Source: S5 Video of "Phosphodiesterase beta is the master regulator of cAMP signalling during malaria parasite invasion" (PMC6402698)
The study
The authors work with Plasmodium falciparum grown in human red blood cells. Phosphodiesterases break down cyclic nucleotides, the messengers cAMP and cGMP. They use a line (PfPDEβΔcatHA) in which rapamycin activates a split Cre recombinase that cuts out the catalytic domain of one of these enzymes, PDEβ, and ask what the enzyme does in the blood stages.

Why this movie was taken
It is one of several films of single schizont ruptures, from rapamycin-treated or mock-treated (DMSO) cultures, used to follow the released parasites (merozoites) among red cells. This one is rapamycin-treated. Single grey panel, widefield transmitted light, 100x oil objective; no fluorescent marker is described. Filming follows schizont rupture; images were acquired every 150 ms for about 8 min, but the file appears to hold fewer distinct frames, roughly one per second. The printed clock runs from 0:00:00 to 0:08:13, read here as h:min:s. Scale bar 5 µm.

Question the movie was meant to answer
What do the merozoites released from a rapamycin-treated schizont do when they meet nearby red cells, and how, if at all, do those red cells respond?

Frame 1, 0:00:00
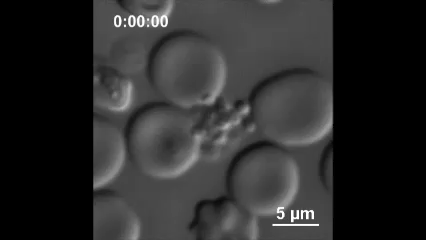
A schizont has just burst, and its merozoites sit in a tight, still undispersed cluster in the gap between four uninfected red cells. Each merozoite is a polarised cell little more than a micrometre long that must enter a red cell within minutes. In wild-type parasites, it attaches and deforms the host membrane for about ten seconds, turns its apical end onto it, and discharges micronemes and rhoptries. The rhoptry neck proteins and AMA1 form a tight junction, and an actomyosin motor drives the parasite through in about ten seconds more. About half a minute later the host usually becomes a spiky echinocyte, which recovers over 5–10 minutes (PMC4344246).

Cyclic nucleotides time these steps: cGMP, through PKG, triggers egress and microneme release, and cAMP, through PKA, is needed for invasion. Parasites lacking PDEβ activity would probably hold these messengers abnormally high, so the film tests whether they can still complete the sequence.

For now, the four neighbours are smooth and rounded, with no clear host response. Merozoites already touch the two red cells on the cluster's near side, and a small dark body on one may be an attached parasite. The lobed cell beyond the lower neighbour is already misshapen, so its shape cannot be credited to anything filmed here.

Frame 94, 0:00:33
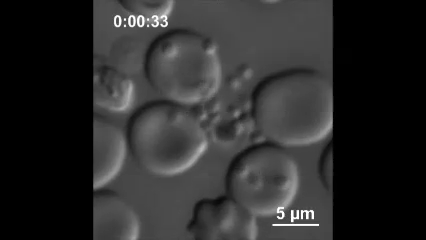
The merozoites scatter from the rupture site within about ten seconds, and contact with red cells begins at once, so release and first contact work in this treated culture. Parasites roam over the faces of the upper and near-left cells within the first few seconds and reach the lower neighbour from about 14 s, with two there by about 27 s. On the upper cell one crosses the face by a few micrometres while another keeps to the far rim from about 0:20. Contact is therefore mostly loose and movable, by gliding or by rolling and drifting, which these frames cannot separate. The dark body I suspected was attached at the start did not stay put.

The near-left cell is already being deformed: its parasite-facing side is drawn to a point at about 0:10–0:12, rounds up, then bulges to a blunt corner at 0:31–0:33. The repeat beside parasites supports membrane deformation by adhesion and motor force. No merozoite visibly enters, and no contacted cell has turned spiky.

The dark round body left among the stragglers is probably the residual body, the old food vacuole packed with haemozoin.

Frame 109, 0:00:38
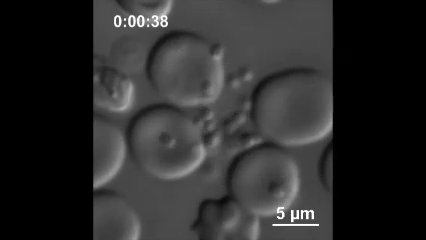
The merozoites are now working actively on three host cells, and two of those cells change shape beside them. One parasite travels about 3 µm in 5 s from the upper edge of the near-left red cell to the middle of its face. Another crosses the lower red cell toward its far margin at a similar pace. Such steady paths favour actomyosin-driven gliding, although the presumed residual body also shifts with no motor of its own, so drift or tugging may contribute.

The near-left cell loses its blunt corner and is rounded again, with a shallow notch where parasites press. The upper cell's parasite-facing side flattens to an angular corner, with one merozoite held at the rim and another near that corner. This strengthens the earlier guess of parasite-driven deformation, probably through adhesin–receptor binding and motor force.

The upper cell's other parasite fades from view by 36 s, with no visible entry, so it may have detached or left focus. No host has turned spiky.

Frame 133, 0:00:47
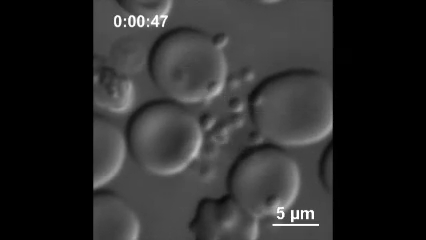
The merozoites are still pulling on host cells, but their grip is not holding. The near-left red cell is drawn to a point toward the parasites at about 41-43 s, then springs back to a smooth disc by 45 s as the gap between them opens. The upper cell's corner also rounds off by 45 s. The spectrin-backed membrane is elastic, so this recovery suggests that the parasites' adhesive or motor force was released, with no lasting damage to the host.

The parasite crossing the near-left cell vanishes by 41 s with no sign of entry, so it probably detached or left focus. A parasite reappears over the upper cell at 41 s and wanders across it, perhaps the one lost earlier.

Two merozoites stay on the upper cell, one at its parasite-facing side and one perched at the far rim, now protruding more fully outside. Sustained contact there is not yet committed entry, and no contacted cell has become spiky.

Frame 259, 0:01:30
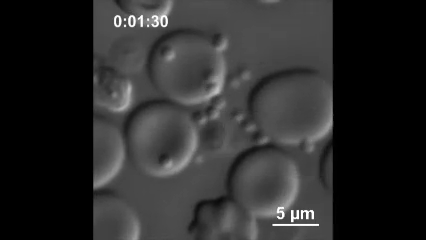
Merozoites in this treated culture now split into two behaviours: some hold one spot on a host, while others keep roaming. The far-rim parasite on the upper red cell has kept to the same stretch of rim since about 0:20, rocking about 1 µm inward at 1:01–1:06, and another remains near the parasite-facing corner. A third appears on the opposite side of that cell's face by about 59 s and barely moves for the next 30 s. My earlier remark that their grip was not holding therefore applies only to some of them. In wild-type parasites, pre-invasion and entry each take only about ten seconds on average (PMC4344246), so a hold of over a minute without visible internalisation suggests a stall between attachment and junction-driven entry.

Deformation can be sustained yet stay reversible: the near-left cell is drawn to a point around a parasite from 0:52 to 1:04, then rounds up as that parasite sits outside its rim. Another parasite lies over its face from about 1:23. Parasites come and go over the lower cell, which is clear by 90 s, while one settles on the large cell's edge from about 76 s. The haemozoin-rich residual body lodges against the large cell's rim from about 0:57 to 1:12, then drifts back into the gap. No host turns spiky.

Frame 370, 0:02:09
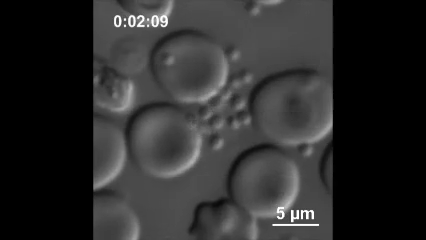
Merozoites are now letting go of host cells, even after long holds. The upper red cell's far-rim parasite still indents the margin at 1:50, lifts off between 1:53 and 1:55, and by 2:09 remains about 1 µm outside a smooth rim. A second parasite glides or rolls about 3 µm across that cell's face in 6–7 s, passes the first at 1:42–1:44 and fades by 1:46, so the one that leaves is most likely the long-term holder, after about a minute and a half. In wild-type parasites a tight junction is normally a firm commitment. Release therefore suggests that my earlier "stall" falls before a durable junction forms, probably at weaker adhesin binding.

The near-left cell's parasite slides from its face to the lower rim by 1:57, lies free below it at 1:58 and is gone by 2:03. Visitors cross the lower cell from about 1:31 to 1:46 and again from 1:51 to 2:02. The upper cell's corner, pulled sharp at 1:37 and 1:50, is round by 2:09 with its parasite no longer visible there. Only the merozoite on that cell's opposite face persists.

The residual body leaves the gap at about 1:44 and probably passes out of focus along the large cell's near side. A broad, blurred dark patch then spreads over that cell from 1:59.

About ten merozoites now crowd the gap between hosts, still extracellular. I see no entry and no spiky host.

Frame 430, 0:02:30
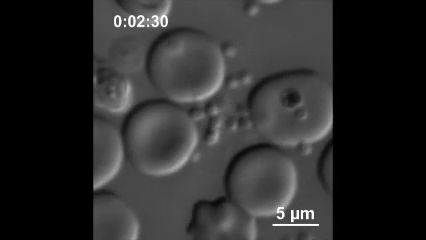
The host contacts still fail to become commitments, and the most striking change is a piece of debris passing over a red cell. The blurred dark patch over the large cell contracts from 2:12 into a compact, granular body about 2 µm wide, sharp by about 2:23, which shifts position with a merozoite beside it from about 2:16. This is most probably the haemozoin-rich residual body: it left the gap about half a minute earlier, no longer appears there, and the patch drifts across the cell as it sharpens. A membrane pit could look similar in one frame, but would not be expected to travel like this, so I do not count it as a host response.

The upper cell's persistent merozoite slides to the rim between 2:14 and 2:23 and drifts back over the face as a blurred ring at 2:28–2:30, so even its hold of more than a minute was movable. Parasites notch the near-left cell at 2:12–2:16 and again at about 2:23, with recovery between. The large cell's lower-edge parasite has stayed outside for over a minute. No host has become spiky.

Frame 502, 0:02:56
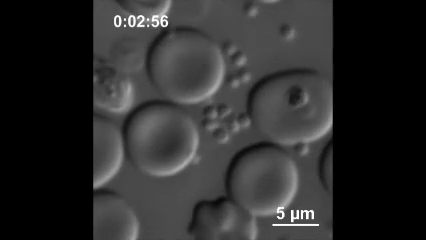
Merozoites still move readily over host cells, and one now holds a red cell by a point without entering. At the near-left cell's lower rim a dark body sits just inside the outline from about 2:34, and the margin there is drawn to a slight point by 2:47–2:51, a contact of nearly 20 s. By 2:56 the outline in this focal plane looks round with a merozoite at its outer edge, which argues against entry, although it may still be attached. Parasites pass over the upper red cell's face, one for about 12 s and two together at 2:47, with none clearly there by 2:56, and its outline stays smooth.

The dark body over the large cell stays compact and granular while shifting and changing outline, with a merozoite travelling beside it as if loosely stuck. This strengthens its reading as the residual body rather than a deformation of the membrane.

The parasite at the large cell's lower edge has held for about 100 s without visible internalisation. Others sit clumped in the gap and beside the upper cell. Without a visible junction or entry, and with no new spiky host, the block still appears to fall after attachment. Disturbed cyclic-nucleotide signalling could explain it, but this film cannot show that.

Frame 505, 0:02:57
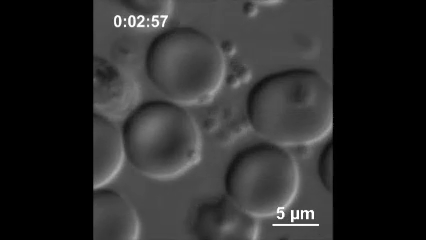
Merozoites are engaging at least two red cells at a level the previous focal plane missed. The focus jumps within this second, so the sudden differences are not all new events. The near-left red cell now shows a distinct corner at its lower rim, with a small dark body, probably a merozoite, just inside the outline and the margin straightened on either side. The upper cell has a weaker bulge with a parasite at its gap-facing rim. Adhesion, perhaps with motor force, is probably drawing the elastic membrane toward each parasite. A body inside the outline could lie over or under the cell, so this is not evidence of entry.

The corner lies at the rim that was held from about 2:34, so this is probably the same attachment continuing past 20 s rather than a new one, and the round outline a second ago was partly a matter of focus.

The presumed residual body blurs along with the clump in the gap, consistent with a separate object at a different height from the large cell's rim. The fading of that cell's lower-edge parasite likewise shows neither detachment nor entry. No host has newly turned spiky.

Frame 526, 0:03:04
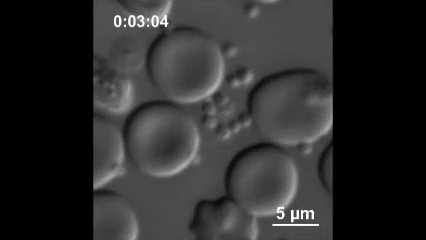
Merozoites are still attaching and tugging, but these contacts reverse within seconds. The near-left red cell stays drawn to a corner until about 2:59. By 3:00 to 3:02 it is round again, with a merozoite outside its rim, so the body that seemed inside the outline at 2:57 had probably not entered. The neighbouring red cell farther from the cluster then responds: a small dark body appears at its lower rim by 3:03 and the margin is pulled to a point, still there at 3:04. Adhesion, probably with motor force, can evidently still deform a fresh host.

With focus restored, the large cell's lower-edge parasite is still outside, after nearly two minutes without visible internalisation. The presumed residual body moves about 3 µm toward that cell's far edge and blurs while nearby parasites sharpen, as expected of a separate object drifting over the cell at another height. The lobed cell only looks crisper; no contacted host has become spiky.

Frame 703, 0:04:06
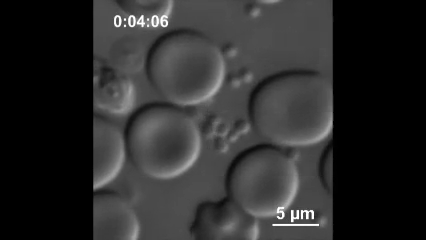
The merozoites are still moving between hosts four minutes after rupture, but none has visibly entered. The one that tugged on the left-hand cell can be followed almost second by second: it hangs beside that cell to 3:16, is over its rim at 3:17–3:21, lies at the upper rim of the next red cell below by 3:23, moves over that cell from 3:40, and is free and blurring by 4:01. It is probably one parasite testing two hosts and committing to neither.

The large cell's lower-edge parasite keeps its place until about 3:52, roughly two and a half minutes, then shifts just inside the rim and is lost by about 3:56. A different merozoite is already crossing the adjacent lower cell at 3:51–3:56, and briefly draws that cell's far margin to a corner at about 3:57–3:59. Another small body passes along the narrow space between the two cells by 4:06; it could be the one lost from the large cell's edge. Brief contacts also distort the large cell's margin at 3:15 and 3:25, with recovery by 3:36.

The dark granular body lies clear of the large cell, beyond its far rim, by 3:15, confirming that it was the residual body and not part of the host.

The hosts end round and unspiked. The clump in the gap keeps rearranging but does not disperse. In wild-type parasites invasive capacity declines within minutes, so the chances of entry are probably falling.

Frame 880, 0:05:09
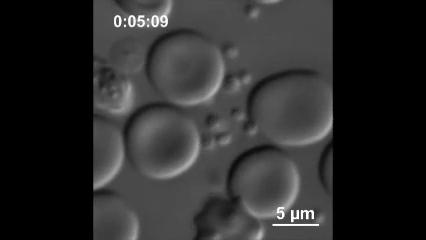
The merozoites still touch hosts at five minutes, but their contacts are brief and now barely deform the membrane. The one at the lower cell's rim slips off into the medium by about 4:12. Another sits outside the near-left cell's lower edge until 4:18 and drifts away out of focus. A further parasite touches the near-left cell's upper rim at about 4:21–4:25. One, possibly the same, then moves about 2 µm over that cell's face at 4:29–4:34 before fading, without changing its outline. One in open medium at 4:37 blurs by 4:47 as it drifts out of focus. The upper cell is slightly notched at its gap-facing margin at 4:17 and 4:47. A small body, probably a merozoite, lies over its face at 4:56–5:02, and a faint, out-of-focus ring is still there at 5:09, with no visible entry. Parasites at the edge of the gap press briefly on the near-left cell's rim at 5:02–5:08, leaving it round.

The earlier strong tugging has thus faded, probably as adhesin or motor activity wanes, although fewer productive encounters could look similar. One merozoite stays beside the large cell's rim without visibly indenting it. The gap's clump loosens by 5:09, so its cohesion was not permanent.

The already misshapen lobed cell shifts and changes profile after 4:47. It may be tilting or rolling, and a faint blur nearby does not establish parasite contact. The rounded hosts remain unspiked.

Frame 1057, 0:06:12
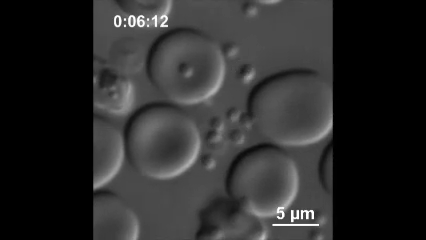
At six minutes the merozoites can still rest against red cells but are not driving into them. One comes into focus over the upper red cell's face by 5:14, moves about 2 µm toward the middle by 5:23, and then stays there to within a few tenths of a micrometre until 6:12, nearly 50 s. It could be weakly held by adhesins, or have simply settled in the cell's central dimple. Its relief remains as distinct as that of free merozoites, and the host margin stays smooth, so I see no sign of entry, although this face-on view cannot exclude a shallow one.

The merozoite beside the large cell moves slightly off its rim at 5:41 and parasites are back near it by 5:50, so that contact is loose too. Another passes from below the near-left cell to near the lower cell's rim within about 10 s, without deforming it. The gap's parasites keep regrouping, with much of this motion probably passive. The absence of strong tugging supports waning activity, and none of the rounded hosts turns spiky.

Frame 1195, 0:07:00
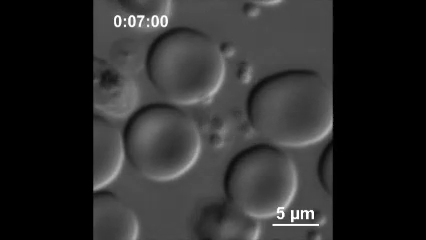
The merozoites can still pull a red cell out of shape more than six minutes after rupture, but none holds on. At the near-left cell's gap-facing rim one parasite lies just inside the outline at about 6:17 with others alongside, and the margin is drawn to a clear corner that comes and goes until about 6:28, then rounds up within a second or two as a body moves away. A corner lasting about ten seconds is as long as some of the early ones, so my inference of waning activity needs softening: at least one parasite probably keeps adhesive and perhaps motor force, although such pulls are now rare.

The parasite over the upper cell leaves the centre of its face at about 6:19. A body, probably the same one, wanders over the lower half, lies about 2–3 µm away near the lower edge at 6:27 and is gone by about 6:32. A parasite inside the host would not be expected to do this, so the earlier contact was loose adhesion or simple settling, not a shallow entry.

Faint bodies cross the lower and near-left cells briefly at 6:34–6:45. Parasites in the gap and beside the large cell keep regrouping outside hosts; their blurring at 7:00 reflects height, not entry. The rounded hosts remain smooth, without the spiky response that often follows wild-type invasion.

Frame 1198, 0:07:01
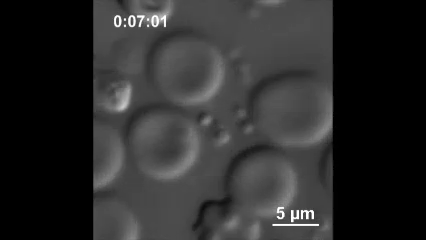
The merozoites in the gap are still outside red cells at seven minutes, and they lie at a different height from the host rims. The focus jumps within this second, softening the red cell margins while four gap parasites sharpen, so these are not parasites arriving. Those beside and beyond the upper cell blur instead, so the population is spread over at least two levels. The gap parasites may have settled toward the glass, though the direction of refocus is unknown.

One of the four sits close to the near-left cell's upper rim and two lie beside the large cell, all outside the outlines and without a visible dent. Apparent contact in projection may therefore overstate real adhesion, including in some earlier brief encounters. The small body at the upper cell's lower rim fades with that level, which shows neither release nor entry.

The lobed cell's crisp, angular edge and the newly bright body near the left-hand cells are also best read as refocusing, not new host responses. No rounded host is spiky.

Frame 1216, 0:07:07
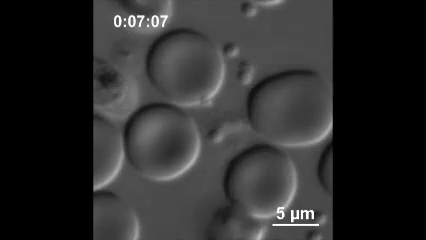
The merozoites in the gap are still loose, extracellular cells that stick to one another more readily than they engage a host. Between 7:01 and 7:02, before focus changes much, four separated parasites become a loose string of about five, which then folds and rearranges each second, one end near the large cell's rim without denting it. Brownian motion and weak mutual adhesion could account for jitter on this scale, so it is poor evidence of motor activity.

Focus then returns gradually to the host rims. The gap cluster shrinks to one parasite and a faint smear by 7:07, while those beside and beyond the upper cell sharpen. This confirms two populations at different heights, not dispersal or entry. A small body reappears at the upper cell's lower rim, so it may have stayed there throughout, although the membrane is at most slightly uneven.

The bright body near the left-hand cells now looks dark and granular, possibly haemozoin in an infected cell or remnant. The rounded hosts remain smooth and unspiked.

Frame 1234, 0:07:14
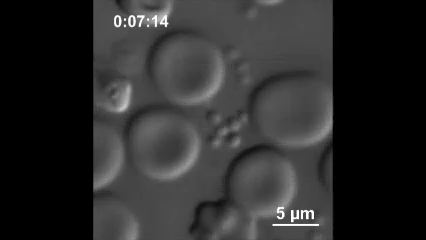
The merozoites remain a loosely cohesive, extracellular group in the gap, and seven minutes of host contact have still produced no visible entry. As focus returns gradually and then more abruptly to their level, about six or seven parasites reappear where one and a smear were visible at 7:07, confirming that they had stayed in place. They rearrange within a second or so, briefly forming a squarish group at 7:13, while one end of the chain lies against the large cell's rim without denting it. Weak mutual adhesion and Brownian jostling probably suffice, though residual motor activity cannot be excluded.

Beside the upper cell, one parasite and a pair come into a row of three by 7:12, then blur with that level. This again suggests that they stick to neighbours more readily than to hosts. The small body at that cell's lower rim fades too, leaving its fate unresolved.

The lobed cell now shows knobby projections, but it was misshapen from the start and sharpened with refocus, so this is not a new echinocytic response. The rounded hosts remain unspiked.

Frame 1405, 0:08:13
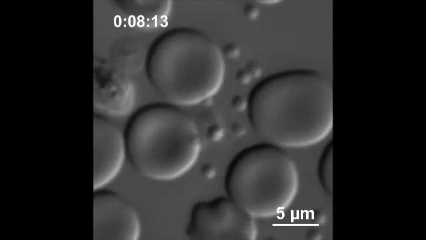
The merozoites end the film still outside red cells, and the gap's group comes apart without entering a host. Its loose chain persists at 7:33, then opens from 7:42 into separate parasites. Two remain singly beside the large cell without denting it, while a compact, dark body, perhaps overlapping parasites or haemozoin-bearing debris, is left in the gap. Many of these parasites stay sharp alongside the host rims, so the two-level separation I proposed is not fixed.

The small body at the upper cell's lower rim persists outside it, with at most a slight pull on the membrane. The near-left cell's gap-facing rim becomes slightly uneven from about 8:02 to the end, so weak adhesion may continue. A merozoite at the lobed cell's edge at 8:04 has probably moved about 3 µm away by 8:13.

Overall, these released parasites attach and transiently deform hosts, but no entry or new echinocyte is visible. In other work echinocytosis goes with rhoptry discharge and still occurs when the tight junction is blocked (PMC4344246). Its absence here therefore suggests that these contacts stopped even earlier, before effective rhoptry discharge. Disturbed cyclic-nucleotide signalling could explain that, though one rupture cannot prove it.

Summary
*P. falciparum* merozoites leave a ruptured schizont and must attach to a red cell, deform it, reorient, discharge their rhoptries, form a tight junction and drive in by actomyosin motor. cGMP and cAMP signalling time these steps. Here the merozoites start as a tight cluster (0:00) and scatter within about 10 s, touching two hosts at once and a third from 0:14. Up to about 3:20 they move over host faces, hold at rims and pull margins into corners that round up again, as in the near-left cell at 0:10–0:12, 0:41–0:43, 0:52–1:04 and 2:34–2:59. Some contacts are long: one on the upper cell's far rim lasts from about 0:20 to 1:53, and one on the large cell's edge from about 1:16 to 3:52, yet both sites later empty. Strong pulls then become rare, with one clear corner at 6:17–6:28. Parasites remain outside, regrouping in the gap until their chain opens from 7:42. No entry is visible by 8:13, and the rounded hosts stay smooth. The dark body over the large cell (2:12–3:04) was the drifting residual body.

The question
These merozoites attach, move over and transiently deform red cells, but none visibly invades. Hosts respond with local, reversible dents or points and no new echinocytosis; the lobed cell was misshapen from the start. The movie answers partly. Attachment is clear at 1:30, deformation at 0:52–1:04, 1:37–1:50, 3:03–3:04 and 6:17–6:28, and continued extracellular life at 7:00 and 8:13. Focus changes, parasites lost from view and face-on contacts mean that a missed entry cannot be fully excluded. The study's two mock-treated films show the contrast: in each, several neighbouring red cells contract and turn spiky within minutes. But the two other rapamycin-treated films also show spiky hosts, and one is captioned as showing invasion, so this rupture is not typical of every treated schizont. Losing PDEβ cut invasion by about 70%, with PKA apparently overactive through uncontrolled cAMP (PMC6530879), which fits this film, but one rupture cannot attribute its outcome to that.

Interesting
First, long holds are reversible. In wild-type parasites pre-invasion and entry each take about 10 s (PMC4344246), yet here a parasite can hold for one and a half to two and a half minutes and leave. Another can be followed from the left-hand cell (3:02–3:21) to the red cell below it (3:23–3:57) and away again. Release is fairly certain, the identity of the switching parasite probable. Imaging labelled AMA1 and RON4 with tracked parasites, in treated and control cultures, would test whether a junction ever starts.

Second, these contacts deform hosts but trigger no echinocytosis. Elsewhere echinocytosis goes with rhoptry discharge and survives a blocked junction (PMC4344246), so the stop probably comes before effective discharge. In parasites lacking PKA, deformation and echinocytosis persist although entry fails (PMC6530879), so too much cAMP signalling might act at a different step from too little. This is a guess from one rupture. Calcium imaging at the contact site and a rhoptry secretion assay, scored over many ruptures, would test it.

Third, parasites cling to one another in the gap, and one stays about 1 µm outside the upper cell's far rim from about 1:55 to the end. Stranded merozoites also stay grouped or fixed in place for minutes in the mock-treated films, so this is probably ordinary stickiness to neighbours or glass and not an effect of treatment. The persistence is clear, the mechanism a guess. Passivated glass and adhesin-blocking antibodies would test it.

